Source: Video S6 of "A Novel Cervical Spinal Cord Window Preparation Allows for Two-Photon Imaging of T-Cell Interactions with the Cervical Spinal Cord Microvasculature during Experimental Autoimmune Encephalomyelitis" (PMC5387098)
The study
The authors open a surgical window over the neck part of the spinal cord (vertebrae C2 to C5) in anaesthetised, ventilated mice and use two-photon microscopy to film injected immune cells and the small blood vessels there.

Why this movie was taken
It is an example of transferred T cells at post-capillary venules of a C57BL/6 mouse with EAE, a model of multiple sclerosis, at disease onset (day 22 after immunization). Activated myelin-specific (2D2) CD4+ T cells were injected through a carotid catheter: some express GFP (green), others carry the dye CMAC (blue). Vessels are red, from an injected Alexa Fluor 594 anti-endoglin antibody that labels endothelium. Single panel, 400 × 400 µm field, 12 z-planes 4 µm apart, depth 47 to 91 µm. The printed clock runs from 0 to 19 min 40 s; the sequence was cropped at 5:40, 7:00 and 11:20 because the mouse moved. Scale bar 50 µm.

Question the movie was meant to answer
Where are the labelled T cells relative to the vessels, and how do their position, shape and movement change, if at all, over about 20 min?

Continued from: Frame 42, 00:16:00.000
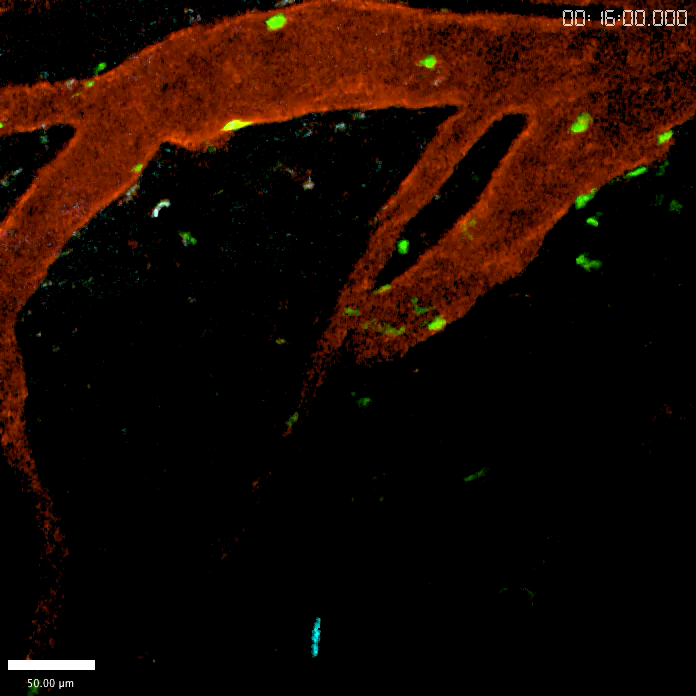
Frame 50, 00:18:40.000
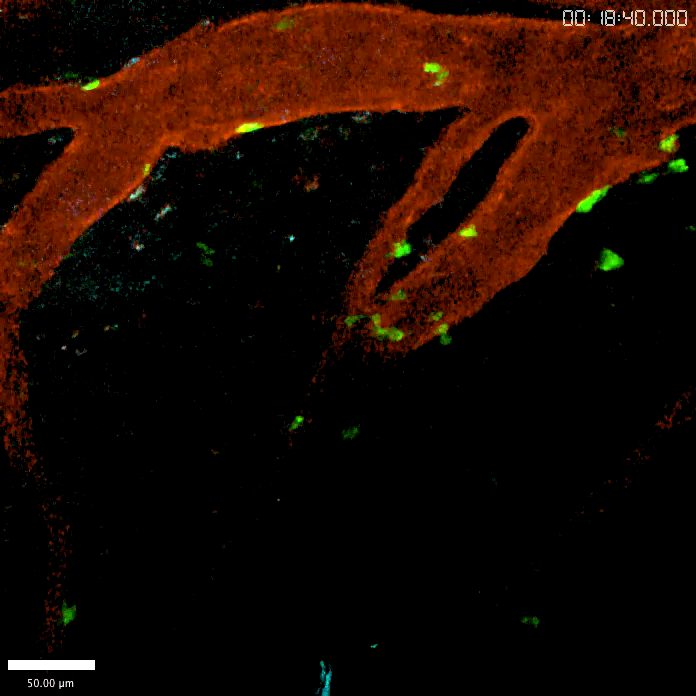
One T cell at the lower branch's outer margin is probably crossing the endothelium. At 16:00 its signal lies wholly inside the endoglin edge. From 16:40 a small process shows just outside, and by 18:00-18:40 nearly half the signal forms a rounded body reaching 7-8 µm beyond, while the inner part shrinks. Neighbouring vessel outline stays put, so this fits diapedesis better than depth change, although sliding around the vessel's outside is not excluded.

At the main venule's other end, the outer lobe of the body that straddled the wall moves off along the outside while the inner one stays; these were probably two T cells in contact.

Crawling also continues. A GFP cell on the narrow distant vessel covers about 45 µm toward its wider part (roughly 17 µm/min), on either side of its endothelium. In the wide venule, a cell anchored for 16 minutes creeps about 18 µm. The CMAC cell advances at least 22 µm, reaching the field's edge by 18:00 while changing between rod, compact and forked shapes. A GFP cell beyond the lower branch travels about 20 µm, probably in tissue. Outside the venule, two GFP cells converge into one compact signal, through contact or overlap.

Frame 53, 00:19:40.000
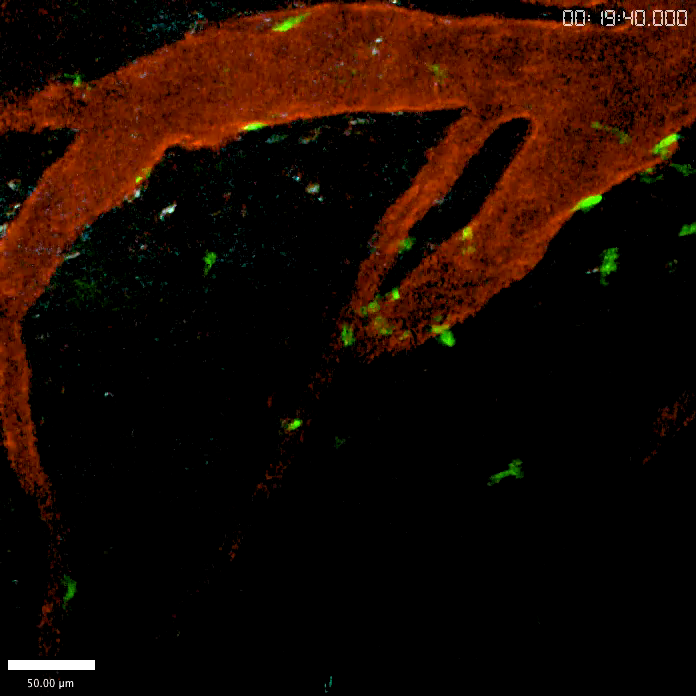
Most T cells end as they began, held at the venule, but one is caught leaving the lower branch. Its outer body now holds about 70% of its visible signal and reaches about 11 µm beyond the endoglin, with a smaller part still inside the margin. This growth outside while the inside shrinks is what diapedesis should look like; the passage is not finished, and a second overlapping cell cannot be ruled out.

With almost no net cord slip, the brightest outer-wall cell stays within a few micrometres of its site, flattening along the wall. Firm adhesion therefore outlasts the movie for most cells, although several reshape in place.

The GFP cell on the narrow distant vessel keeps its heading, advancing about 14 µm in a minute, slower than before but still a crawling pace. The joined GFP signal outside the venule loosens into an irregular body about 20 µm long without clearly separating, so contact or overlap persists.

A cell in the wide venule dims, so depth has changed. A branched GFP cell far from labelled vessels brightens about 9 µm from where faint signal already lay, so it is probably motile in tissue rather than newly emigrated. The CMAC cell is reduced to a remnant at the field's edge, so its outcome is unknown.

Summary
In EAE, inflamed post-capillary venules hold activated T cells on their endothelium. In other work, VCAM-1 and ICAM-1 support arrest, and ICAM-1 and ICAM-2 support crawling in spinal cord microvessels (PMC6970977), before cells enter the perivascular space, where antigen-presenting cells can restimulate them (PMC5116921). Here, most GFP cells were already on or beside the venules at 0:00 and remained so at 19:40, many within a few micrometres of their sites.

A minority crawled. One cell moved from near the fork toward the wide venule's far end at 10-14 µm/min until about 7:40. A second crept toward the fork, turned back between 5:20 and 7:40, then stayed put for several minutes. Late on, a cell tracked along a narrow vessel at about 17 µm/min.

Some probably crossed the wall. On the lower branch's outer margin, one GFP cell passed from inside to outside between about 2:00 and 5:00, and another between 16:40 and 19:40, with a smaller part still inside at the end. A third candidate at 0:40-2:00 is weaker. Around 15:20, cells in all compartments faded together and recovered, a change of focal depth rather than detachment.

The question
The movie answers it partly. Most T cells lie over labelled venules, along their margins or just outside; fewer lie farther away (0:00, 7:40, 15:00, 19:40). Most near the wall are nearly stationary, though rounding, lengthening or forking. Crawlers move at roughly 8-17 µm/min, and one reverses (7:40). The CMAC cell, probably in tissue, alternates pauses with travel and reaches the field's edge by about 18:00.

Position relative to the wall changes visibly for a few cells (2:20-5:00, 16:40-19:40). Diapedesis explains these best, but in this projection a cell sliding around the vessel's outer surface could look similar. Near the main venule's other end, two lobes joined across the wall from 5:00 separated by 18:40, and so were probably two cells in contact. Cord slip, depth changes and cropped intervals break other tracks.

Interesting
First, the three possible exits lie within about 90 µm of one branch margin. Leukocytes elsewhere use preferred exit sites (PMC8437435), so this may be one, or chance. I am fairly confident of the inside-to-outside change, less of the cause. Full z-stacks with labelled endothelial junctions and basement membrane would settle the route, and ovalbumin-specific T cells would test whether antigen matters.

Second, the CMAC cell reversed course. Relative to the fork, it moved about 20 µm toward the venules by 4:20, paused, then from about 8:00 moved at least 70 µm away. Its pause could reflect antigen sampling or simple reorientation; the reversal is certain, the cause a guess. Calcium or NFAT reporters with labelled antigen-presenting cells could test it.

Third, crawling was not one-way: the second crawler turned around inside the margin of the venule. In other work T cells in EAE crawl mainly against flow (PMC5116921) or equally with and against it (PMC6970977). Flow is not shown here, so I cannot say which leg was upstream. A plasma dextran with line scans would tell; integrin blockade would test adhesion dependence.

